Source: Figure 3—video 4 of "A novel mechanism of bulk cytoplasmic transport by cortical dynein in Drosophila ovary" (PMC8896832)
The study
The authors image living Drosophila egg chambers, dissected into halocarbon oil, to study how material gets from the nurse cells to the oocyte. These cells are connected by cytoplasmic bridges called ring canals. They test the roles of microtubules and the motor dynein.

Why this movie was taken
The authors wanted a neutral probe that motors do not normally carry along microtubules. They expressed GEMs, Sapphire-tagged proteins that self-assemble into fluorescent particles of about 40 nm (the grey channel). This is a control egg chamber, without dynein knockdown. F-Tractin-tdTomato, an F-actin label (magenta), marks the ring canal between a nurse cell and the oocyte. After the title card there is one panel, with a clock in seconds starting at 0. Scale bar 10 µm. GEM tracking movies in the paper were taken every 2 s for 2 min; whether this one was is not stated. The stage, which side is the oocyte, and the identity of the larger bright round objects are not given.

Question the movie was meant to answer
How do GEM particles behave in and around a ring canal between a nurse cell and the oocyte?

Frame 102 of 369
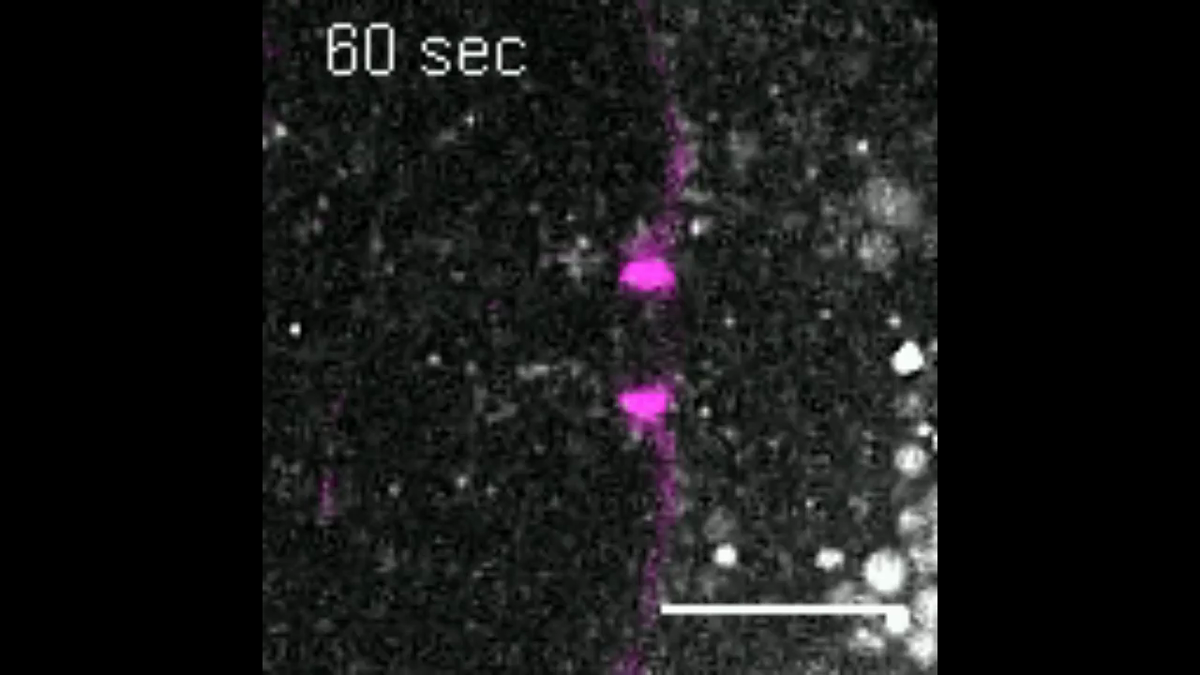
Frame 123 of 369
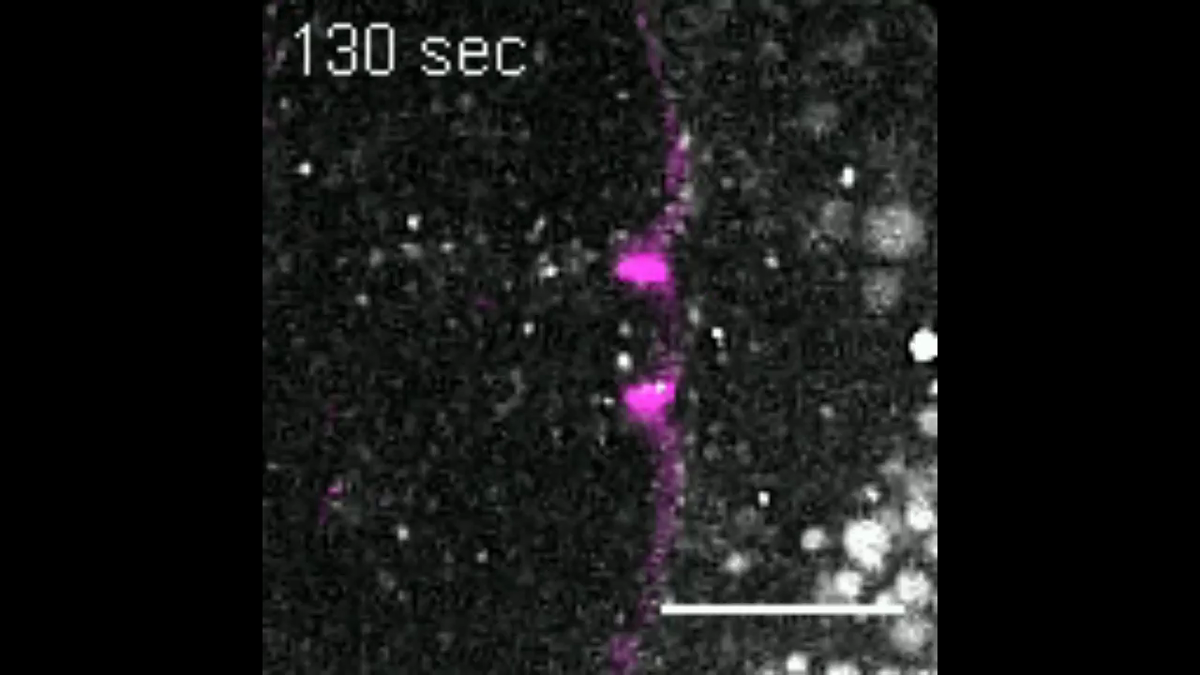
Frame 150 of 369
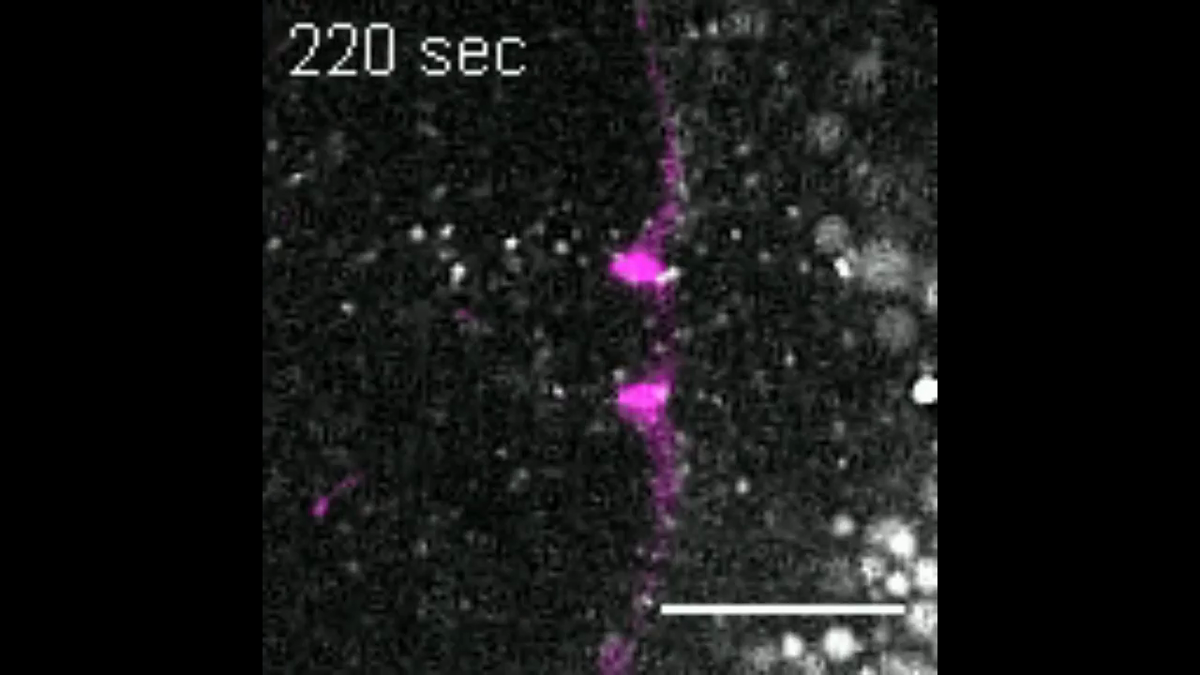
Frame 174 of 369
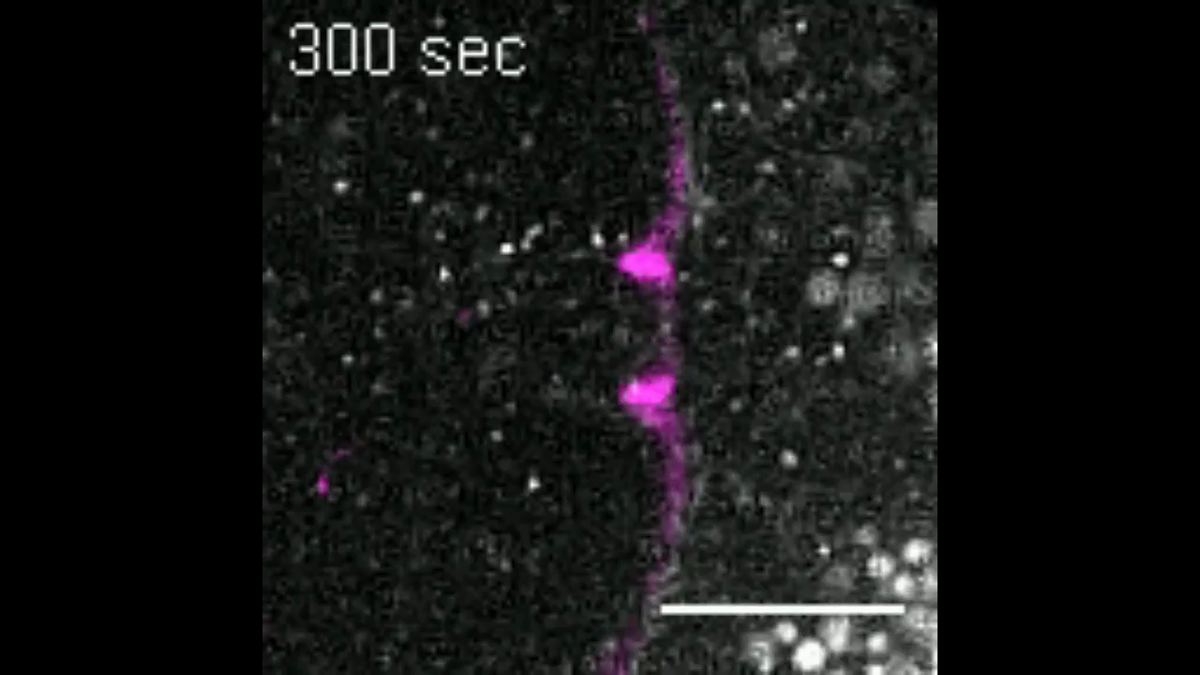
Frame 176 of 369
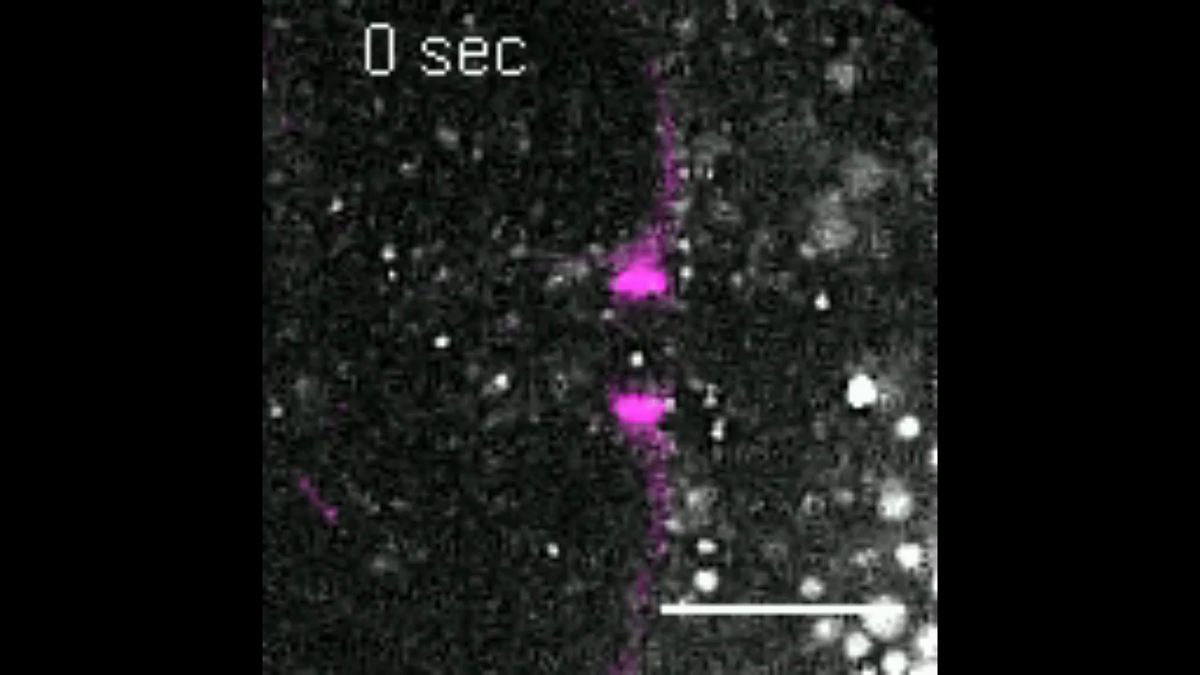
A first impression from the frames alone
GEM-like puncta form a one-sided, long-lived row ending at one side of the ring canal while axial cytoplasm flows past. Few bright puncta lie here at 60–105 s. From about 120–155 s a loose row several micrometres long leads to one rim patch, and it is still there at 300 s, when it slopes toward the rim. No comparable row leads to the other patch. Most members keep their places for tens of seconds while the lumen drifts toward the presumed oocyte. A free 40 nm particle with no motor adaptor should neither line up nor stay. The row may show a microtubule or actin tract, a boundary between flowing and static cytoplasm, or GEM clusters caught on an organelle chain. It could matter because the study treats GEMs as neutral flow probes. Entry of the row into the focal plane remains possible.

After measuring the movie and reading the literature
Slow particle band beside one ring canal
In the one fly egg chamber that could be tested, bright marker particles linger in a band leading to one side of the bridge that feeds the egg, but they are not shown to form a line, and neither what holds them nor why the band thins and refills is tested.

The oocyte is fed through ring canals, and this movie shows neutral 40 nm GEM particles around one. Everything below rests on that single canal.

The limits come first. No z-stack, microtubule label or filament treatment accompanies GEMs here, so the cause is untested. The word "row" is also too strong: when puncta are shuffled in height within their own 3-µm band, lines to the rim collect almost as many (3.47 against 3.74 observed; 10% of shuffles match).

What remains is a dense, slow band. At 115-305 s it holds 6.6 puncta per frame, against 0.8-3.0 in other bands. Line counts peak near the upper rim rather than the lower one. Of 22 band tracks, 13 last at least a minute and 8 of those move less than 1 µm along the canal axis; on the axis the figures are 4 of 12 and 0 of 4. Yet the opposite side is similarly slow, so what distinguishes the band is its density more than its stillness.

Nor did it first appear at 120 s. It held 5-8 puncta in the first 35 s, thinned, and refilled at about 115-125 s, in place. I first put this down to focus drift. Lumen haze and a dip in sharpness fit that, but haze and puncta count correlate at -0.74 early on, and new tracks at 100-130 s were concentrated in the band (7 of 22, against 4 of 44 elsewhere). A shifting plane can cross a local structure, so focus remains plausible, but local change is not excluded.

Why there? For half a minute an F-actin strand ran 2-3 µm from this rim with puncta beside it. Fibres meet the rims in two other movies, and fixed staining shows microtubules at four of four canals. The paper's Discussion describes such nurse-cell-side fibres. I give slowing in this zone about 45%. Against it, the later band shows no actin signal and the fibres occur on both sides. Rivals are a nurse-cell border out of plane, ordinary slow cytoplasm beside the stream, chance, and true recruitment. Persistent GEM puncta were locally aligned in one control chamber and not in one dynein-depleted chamber.

The paper does not mention the band, but its histogram includes slow GEMs, and yeast GEMs vary about 400-fold in diffusion. So it is a new case of a known kind: at this canal, GEM motion depended on position, and z-stacks with microtubules labelled would be needed to say why.

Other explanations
1. GEMs along a nurse-cell border just out of plane, about 20%. For: in the one control chamber persistent GEM puncta trace borders. Against: no F-Tractin border in the band.
2. Slow cytoplasm beside the stream, no filament needed, about 15%. For: the mirror band is similarly slow and the within-band line is not significant. Against: does not explain higher density on one side.
3. Chance clustering of a few long-lived puncta, about 10%. For: 13 long tracks in one canal, frames not independent. Against: persists about 190 s and peaks near the rim.
4. True local recruitment at about 115 s, about 10%, raised from 5%. For: starts local to the band (7 of 22 against 4 of 44). Against: band already present at 0-35 s, and puncta appear in place.
Across all of these, puncta may be GEM clusters, lysosomes or autofluorescence; no unlabelled control exists.

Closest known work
Nearest: PMC8896832 (source; opened by passages). Same: GEMs, canal, flow, and ring-canal actin fibres noted on the nurse-cell side. What is left as new: a dense, slow, one-sided GEM band beside one canal.
PMC10027447 (opened by passages): GEM diffusion in fission yeast varies about 400-fold, largely independent of cytoskeleton and location; shows neutral GEMs need not all move alike, but has no bands or canals.
PMC13286353 (opened by passages): volume EM of ring canals and membrane interdigitations; no particle dynamics.
PMC8106954, PMC12915960 (abstracts only; not opened).
The Lu 2021 Shot paper cited by the source was searched for and not found.

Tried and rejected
Repeated or spliced frames: no.
Bleaching or display scaling as cause of refilling: background falls 25 to 21, opposite in sign.
Nuclear edge: none at the band in the background map.
F-actin along the late band: not above background; the same channel shows the early strand.
Alignment beyond band density: not significant.
Lumen haze as a simple focus readout for the band: rejected, r = -0.74 early, +0.56 overall.
Absence of a similarly slow region opposite: rejected.
Seven literature searches found no GEM band at a ring canal.

